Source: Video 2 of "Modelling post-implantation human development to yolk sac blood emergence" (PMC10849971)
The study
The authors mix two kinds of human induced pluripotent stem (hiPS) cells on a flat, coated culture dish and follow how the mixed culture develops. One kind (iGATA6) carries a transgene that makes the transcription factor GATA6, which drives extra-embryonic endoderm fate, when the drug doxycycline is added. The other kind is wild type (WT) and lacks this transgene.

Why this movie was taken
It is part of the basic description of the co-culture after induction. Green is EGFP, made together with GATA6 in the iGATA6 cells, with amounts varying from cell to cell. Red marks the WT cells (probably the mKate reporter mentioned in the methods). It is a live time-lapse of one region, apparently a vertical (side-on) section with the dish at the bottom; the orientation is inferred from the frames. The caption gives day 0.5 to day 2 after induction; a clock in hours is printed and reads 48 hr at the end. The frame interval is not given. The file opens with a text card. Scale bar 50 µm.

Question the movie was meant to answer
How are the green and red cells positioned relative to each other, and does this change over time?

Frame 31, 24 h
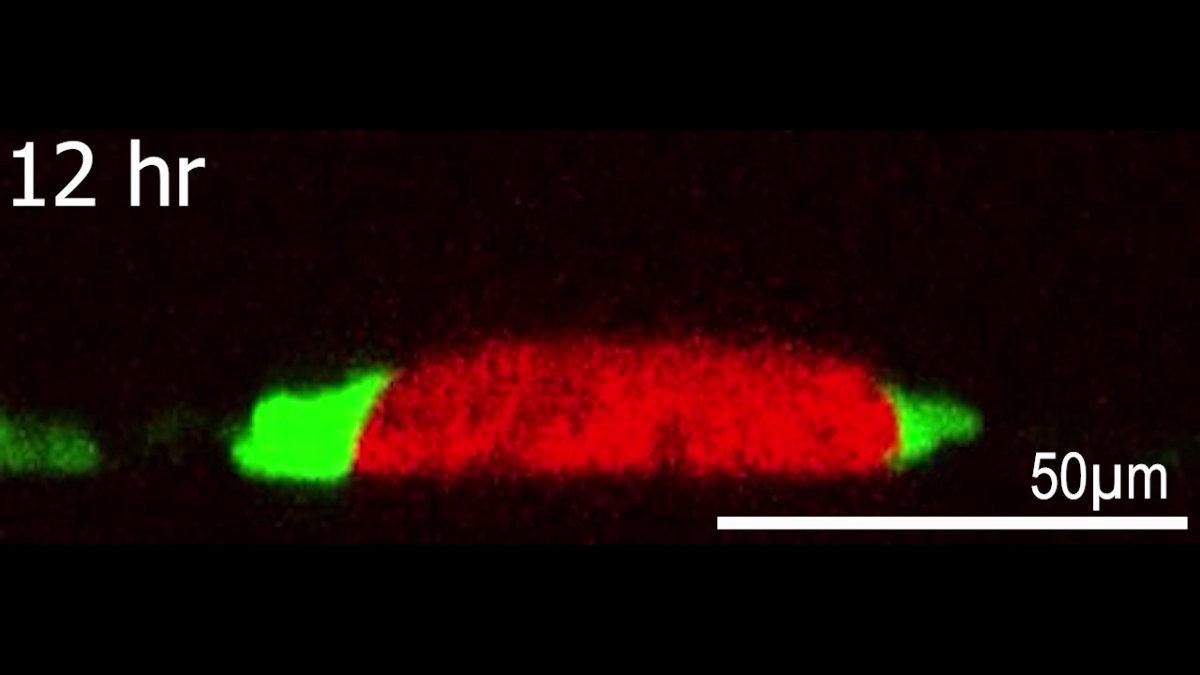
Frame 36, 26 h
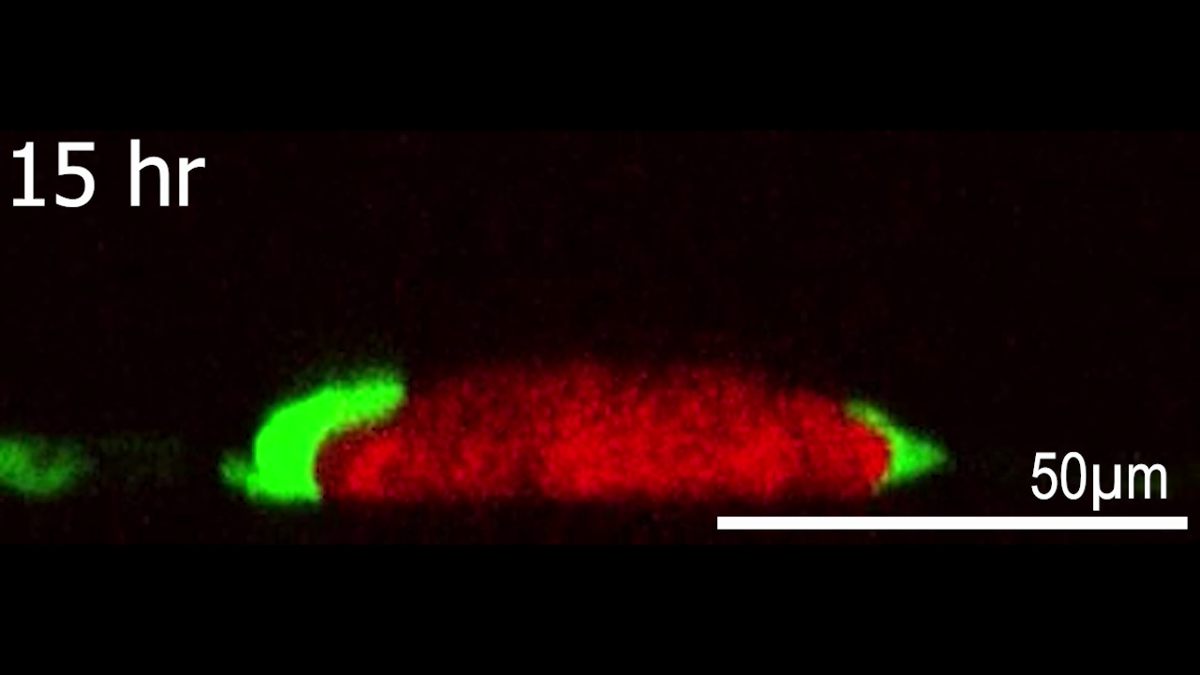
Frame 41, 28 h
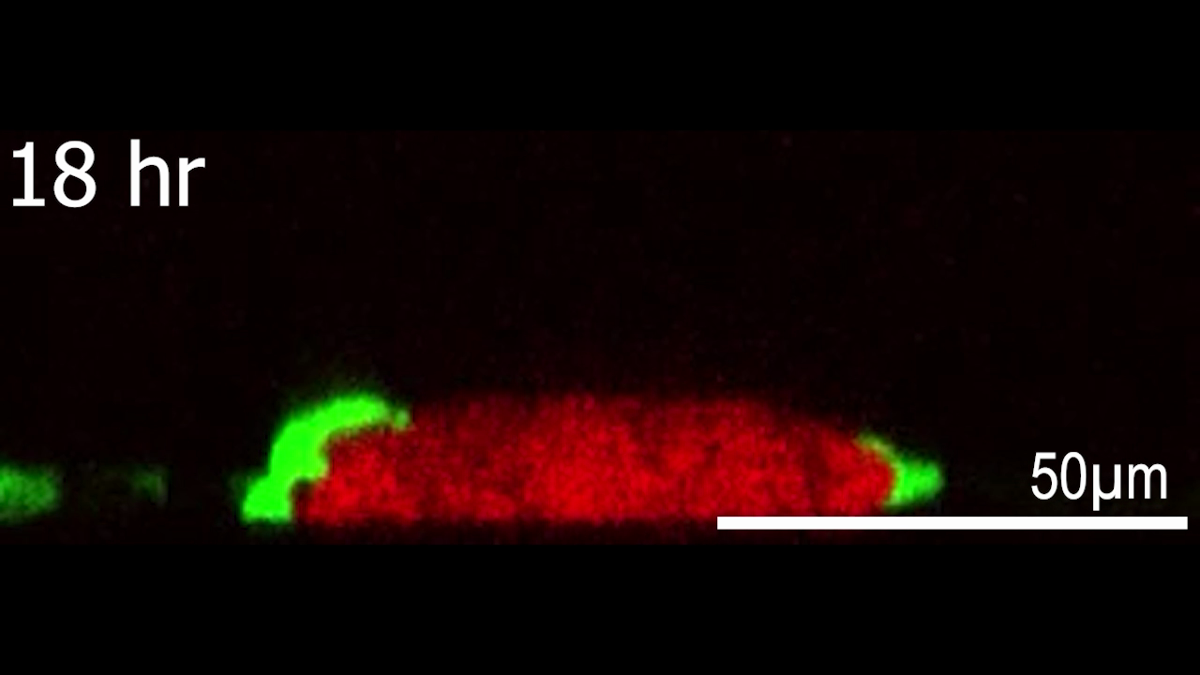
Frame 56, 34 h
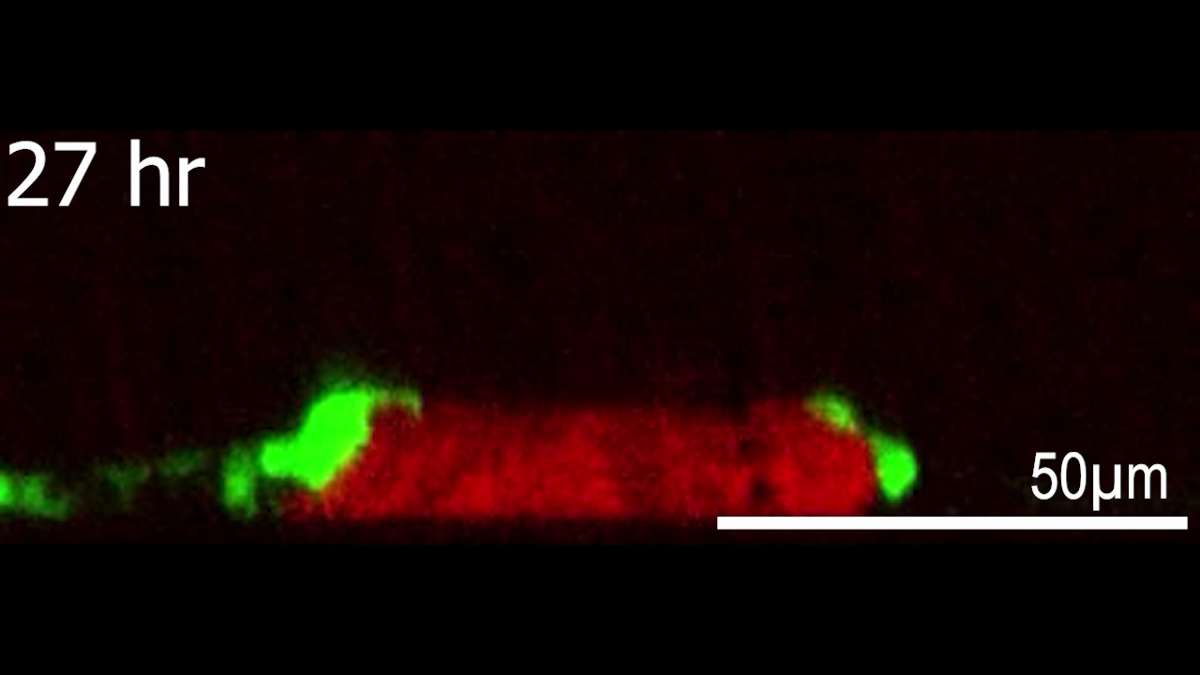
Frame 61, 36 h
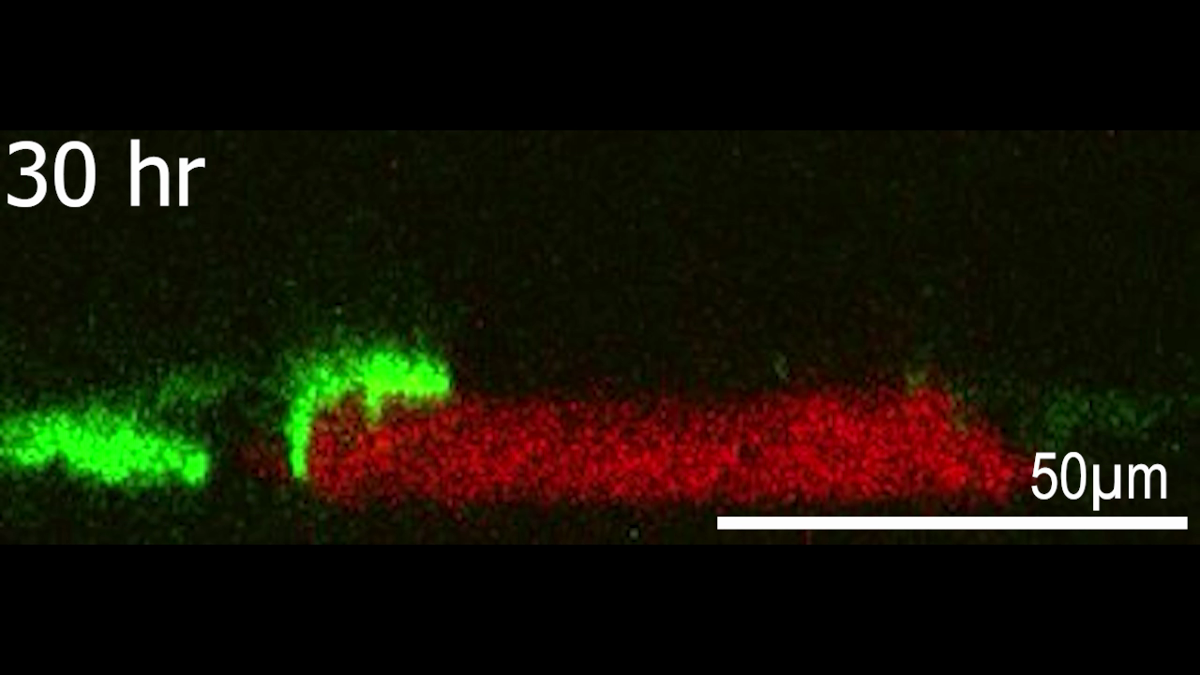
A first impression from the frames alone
Early layering grows mostly from wild-type cells moving under a nearly stationary iGATA6 tip. Seen: from 12 to 27 h on the printed clock the leading iGATA6 tip moves only about 3 µm inward. The wild-type base below pushes outward about 6 µm by 18 h, partly pulls back around 21 h, then sends a wedge under the lifted flank by 27 h. The iGATA6 foot on the dish shrinks from about 13 to 6 µm. Inference: wild-type cells may win the dish and lift their neighbours, so much of the early layering would be substrate competition rather than the migration over the disc named in the title. The in-and-out base movement would fit active wild-type edge protrusion. Alternatives are iGATA6 rear contraction that leaves vacant dish, or a shifting section.

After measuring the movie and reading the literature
Cover cells' climb versus disc undercutting: undecided, one-sided
On one side of a single stem-cell disc the base seems to slide outwards under its neighbours, but the other side does the reverse and the images are not aligned, so the movie does not show that undercutting, rather than cells climbing over the top, makes the early overlap.

The decisive test, tracking both cell types against the dish, cannot be run: the movie has no fixed mark and shows one disc in one section, six images 3 h apart. Conclusions below apply to that section only.

On the left flank the first reader's measurements hold. In raw coordinates the wild-type (WT) base advances further than the iGATA6 tip at 5 of 5 time points up to 3 um above the dish. By 27 h the tip gains 2.5-3.1 um, and the base 6-8 um at 1.5 um height but only 2.5 um at 5 um height. The iGATA6 foot shrinks from 13 um to about 6.7 um and then to a detached 2.5 um remnant.

The right flank does the opposite: its tip moves in 7-8 um while the WT base moves back 2-3 um. An isolated iGATA6 cell and the right outer iGATA6 edge both move left by 5-6 um, the right WT edge by 2.6 um, and the left outer iGATA6 edge by nothing. These are living cells, so the true image shift is unknown. Less than 3 um suffices to reverse the left-flank verdict. Taking the right WT edge as fixed, the base still leads at 18 and 21 h but not at 24 or 27 h; taking the isolated cell as fixed, the tip leads throughout.

Adding both flanks cancels sideways shift. Tips lead in 3 of 5 time points (15, 24, 27 h), are even with WT widening at 18 h, and trail or match it at 21 h. At 27 h it is 10.0-10.8 um against -0.1 to 5.9 um. The lead depends on one step, 21-24 h, when tips close by 8.3 um after receding by 4.6 um, a reversal that a changing section could also produce. I put tip advance as the larger contributor at about 65%. That undercutting makes most of the early layering is not supported; that it contributes at 18-21 h is open. Active WT protrusion, substrate competition and iGATA6 contraction are all untested.

Video 1 is top-down and cannot test this. The paper shows this disc, labels D1.25 'Confinement' and D2 'Migration', draws iGATA6 cells climbing the disc, and says migration follows confinement. A slow tip before 30 h thus does not contradict it, despite the title card. A referee's question about migration versus proliferation was deferred. The nearest mechanism in print is basal lamellipodia under extruding cells (PMC7810754); only its possible occurrence here would be new.

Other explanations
(1) WT undercutting / substrate competition (the reader's reading). Seen for: left base advance, left foot loss, low 27 h wedge, base widening as large as tip closure at 18 h and larger or even at 21 h. Seen against: absent on the right flank (0 of 1); net widening only 0.7-1.6 um at 24 h; wedge limited to about 3 um height. Needed tests (dish-frame tracking, membrane label, WT protrusion block) cannot be run here. About 20% as the main cause over 12-27 h.
(2) iGATA6 foot contraction leaving vacant dish. For: foot width falls by more than half and a gap or fragment appears at 27 h; right outer edge pulls in 6.4 um. Against: left outer edge stays put. Not separable from (1) at 3 h sampling. About 30% as a contributor.
(3) Changing section or registration. For: dish level moves 5.5 um on screen, red texture correlates at only 0.28-0.55 between images, left green area 133 to 95 to 115 um2, tip closure reverses by 4.6 um and then jumps 8.3 um, right WT edge jumps about 17 um at 27-30 h. Against: both flanks stay recognisable. About 45% as a material contributor; it would weaken my sum as much as the reader's reading.
(4) Passive spreading or growth of the WT disc. For: disc height falls 13.5 to 11.3 um; footprints grow in Video 1. Against: sectional area falls 852 to 718 um2. About 30% as a contributor.
Contributor probabilities overlap and are judgements.

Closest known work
Nearest on the system: PMC10849971 (source, opened): same disc, described as confinement then migration over the top. Left as new: only the unproven left-flank basal advance.
Nearest on the mechanism: PMC7810754 (opened, passages): neighbours in MDCK monolayers send basal lamellipodia under a dying cell during extrusion. Same: cells advancing on the dish beneath a neighbour. Differs: within about 30 min, apoptosis-driven, single cells. Undercutting as a kind of behaviour is therefore not new.
PMC7217937 (opened, passages): outer placode cells send centripetal apical protrusions while staying attached at the base; resembles the iGATA6 tip with retained outer foot, different tissue and outcome.
PMC4729822 (opened, passages): earlier GATA6-hiPSC system; WT mKate2 cells sort into compact clusters; no vertical layering in the passages read.
PMC11558136 (opened, passages): MDCK-aPKCi clusters sort and detach from surrounding cells; different cells and mechanism.
PMC8514103 (opened, abstract passage only): RAS epithelium forms two layers differing in substrate adhesion.
PMC3925315 (not opened, search abstract only): envelopment by less adhesive cells in embryoid bodies.

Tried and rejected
Registration by red texture: peak correlations 0.28-0.55 with inconsistent shifts, rejected. Registration by cell edges: nine references gave shifts from +1.1 to -7.5 um and different answers for the left flank, so no single correction was adopted. First segmentation merged the scale bar with the disc from 18 h (false right edge near 126 um); replaced by profiles at fixed heights. 30 h values not used because display levels and the disc edge jump. Video 1: red footprint rises from 1.6% to 4.4% of the field by 36 h on its clock and discs shift and change outline, which cannot separate undercutting from growth.

